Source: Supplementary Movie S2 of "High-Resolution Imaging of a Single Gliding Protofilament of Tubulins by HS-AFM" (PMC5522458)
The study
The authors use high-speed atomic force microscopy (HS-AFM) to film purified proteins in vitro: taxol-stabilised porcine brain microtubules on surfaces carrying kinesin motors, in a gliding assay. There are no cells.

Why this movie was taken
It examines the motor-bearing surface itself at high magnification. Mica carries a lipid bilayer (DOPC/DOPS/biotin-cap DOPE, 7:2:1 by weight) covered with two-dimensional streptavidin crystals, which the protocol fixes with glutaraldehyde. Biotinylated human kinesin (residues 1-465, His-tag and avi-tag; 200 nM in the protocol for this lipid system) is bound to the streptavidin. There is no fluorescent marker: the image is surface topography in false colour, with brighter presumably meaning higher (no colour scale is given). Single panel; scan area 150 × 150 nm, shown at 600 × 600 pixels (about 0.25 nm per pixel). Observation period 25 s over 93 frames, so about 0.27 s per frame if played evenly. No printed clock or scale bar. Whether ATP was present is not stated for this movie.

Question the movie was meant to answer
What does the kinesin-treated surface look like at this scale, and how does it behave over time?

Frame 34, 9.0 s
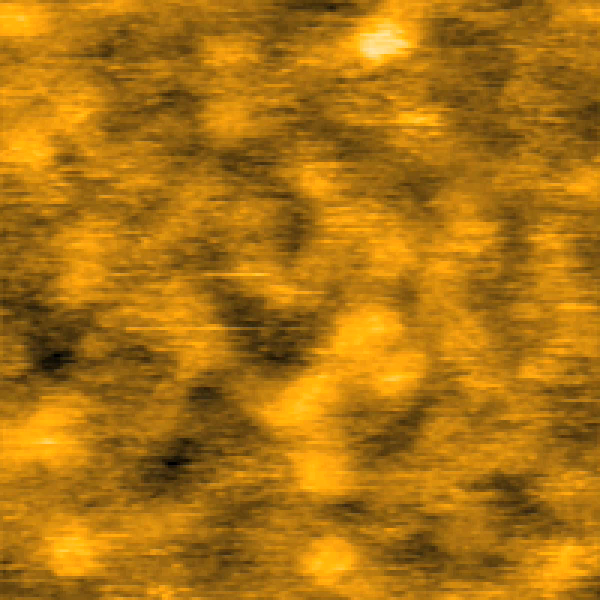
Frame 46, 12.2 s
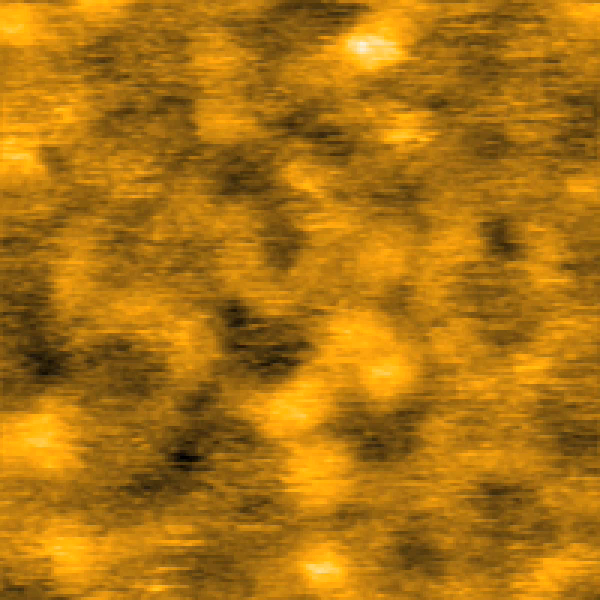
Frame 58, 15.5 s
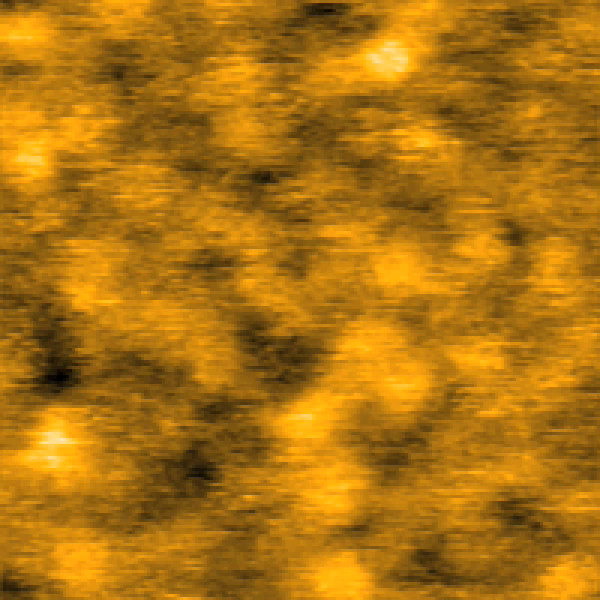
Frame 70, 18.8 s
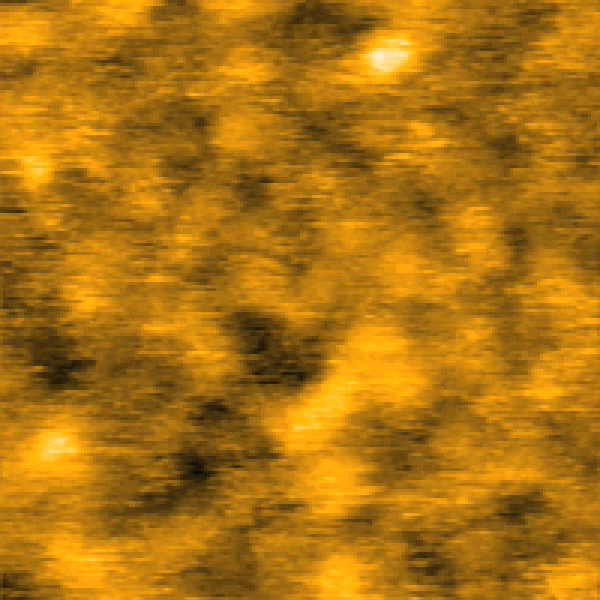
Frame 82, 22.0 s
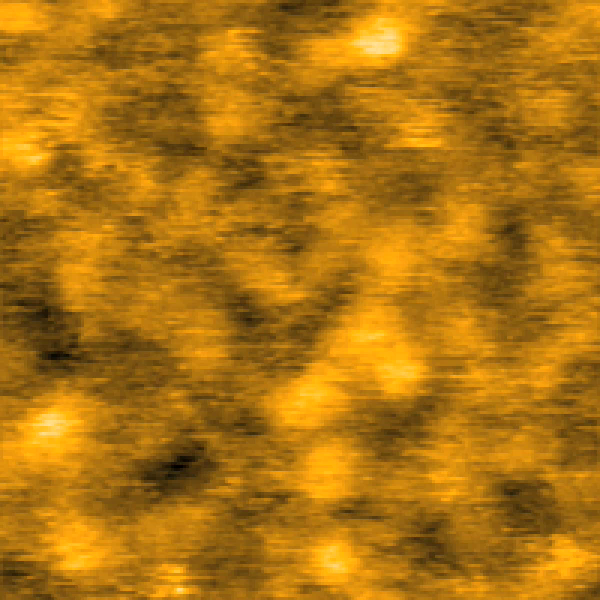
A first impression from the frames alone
One small patch of the motor layer switches open, stays open for about 13 s, then partly refills. In the frames, the gap deepens in one frame at 8.7 s over about 8 x 13 nm and stays low through 11.4-21.5 s. The neighbouring notch then fills at 21.7 s over about 12 x 16 nm, and the near corner of the gap rises at 22.0 s and stays shallower to 25.0 s. Surrounding mounds keep their spacing, and no main protrusion appears or disappears. The patch is the size of one or two kinesin heads. I infer that tethered heads or coiled coils on this saturated surface stick in one of a few resting positions for seconds, then jump. If so, a motor's readiness to catch a microtubule would depend on its neighbours. Displacement by the tip, or loss and rebinding of one molecule, fits almost as well.

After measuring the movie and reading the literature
A gap between surface-bound motors opens, then refills
On a surface crowded with motor proteins, one molecule-sized gap deepened abruptly, stayed deep for about half the film and then filled together with its neighbour; loosely held protein probably moved, but whether by itself or pushed by the scanning tip cannot be told.

First, what is missing: no movie varies tip force, nucleotide or stalk length, or films bare streptavidin, and height is uncalibrated. The cause of the event is therefore untested, and everything below concerns one site, one opening and one refill in one movie.

The movie shows a dense carpet of biotinylated kinesin on fixed streptavidin. One molecule-sized gap was said to open suddenly and later refill. That observation survives measurement. The gap is flat for 8 s, drops in one frame (32 to 33), stays low for 48 frames and rises in one frame (80 to 81). Aligning only to the adjacent lobes gives the same steps. The neighbouring notch, unchanged for 80 frames, rises in the same frame 81. The lobes hardly change.

Two details alter the story. The refill is not a reversal: it covers a 32 x 32 nm area with about three times the integrated change of the 9 x 15 nm opening. And the 13 s dwell is uncertain, because Fig S4b, a still of this field, is captioned 1.0 s/frame.

The gap lies in about the top 1% of patches. Is the rest of the surface switching too? Only weakly shown. Of 26 candidate sites, shuffled frames would give about 11, and a block shuffle as many as were seen; 6 of 26 are clean one-frame steps, two of them this gap and notch.

Is it biology or the probe? A global tip change is unlikely, since other gaps keep their depth. Both events fall on two of the three largest image shifts after frame 20, and changed area correlates with drift speed (r = 0.43). But the direct tests are weak or null: simultaneous steps are not clustered on scan lines (p = 0.21), drift at step frames is not clearly raised (p = 0.08; 0.03 when smoothed), site times are not bunched (p = 0.31), and a 13 nm scan offset left the gap alone. HS-AFM tips can break biotin-streptavidin bonds (PMC7496922), so the tip stays possible. I favour displacement of loosely held protein and leave spontaneous and tip-assisted motion undecided. That the material is a kinesin head is inferred.

The idea that neighbours hold motors in a few resting positions is not excluded, but one non-identical cycle shows no defined state to return to. The other three movies opened are too coarse.

The paper uses this movie only for motor density. Local height switching in packed proteins is known, as in MloK1 channels (PMC5034309). What remains new is one further example, of low interest without controls.

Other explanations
Readings 1 and 2 are specific forms within the class above, so the figures overlap.
1) Neighbour-gated resting states of tethered heads (first reader). For: size suits one or two heads; plateaus; gap and notch change in one frame. Against: 1 cycle only, the refill is about 3 times the opening so no return to a defined state, and the plateau drifts from -149 to -127. About 10%.
2) Loss then rebinding of one molecule. For: drop at frame 33. Against: refill spreads over 32 nm with about 3 times the integral; excess motor was rinsed off. A similar gain 68 nm to the right (+87 versus -85) comes at frame 32, before the loss, so direct transfer is unlikely. About 15%.
3) Tip-apex change altering gap depth. For: image shifts with opposite-sign excess at 33 and 81 (-2.3 and +2.9 px, sd 1.16). Against: other gaps average -90, -93, -92, -92, -96 and fine contrast is steady. About 10%.
4) Alignment error, distortion or rescaling. Against: two alignments agree, frame mean constant. About 3%.
5) Missing frames at 32/33 and 80/81 would double the apparent drift; cannot be excluded, would only blur the timing.

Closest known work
Nearest: PMC7496922 (opened, passages), HS-AFM tip disrupts biotin-streptavidin on DNA origami. Same: method and anchoring chemistry. Differs: no kinesin, isolated sites, occupancy over minutes.
PMC5034309 (opened, passages), MloK1 channels blink between heights under HS-AFM, 1-2 frames per change. Same: local height switching in packed protein. Differs: channels, ligand-dependent, fast and repeated.
PMC6510761 (opened, passages), spacing and binding of surface kinesin under gliding microtubules. Differs: optical, does not view unbound motors.
PMC7538599 (abstract only), transporter height-state dwell times by HS-AFM line scanning.
Left as new: one long-lived height change in a kinesin-coated layer, a new example only. My 8 searches returned no paper on multi-second height states of tethered kinesin; that is a limited search.

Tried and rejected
Duplicate frames and auto-contrast. Global tip sharpening. Alignment artefact. Within-frame distortion: row bands shift similarly at frame 33. Direct transfer from gap to the right-hand site: order is wrong. Bunching of site times: p = 0.31. Scan-line clustering of simultaneous steps: p = 0.21. Drift at step frames: p = 0.08 raw, 0.03 smoothed; not counted as established. My earlier reading that some 26 sites are real persistent jumps: withdrawn, since shuffles give 4-16 and block shuffles 24-40. Height in nm: impossible.

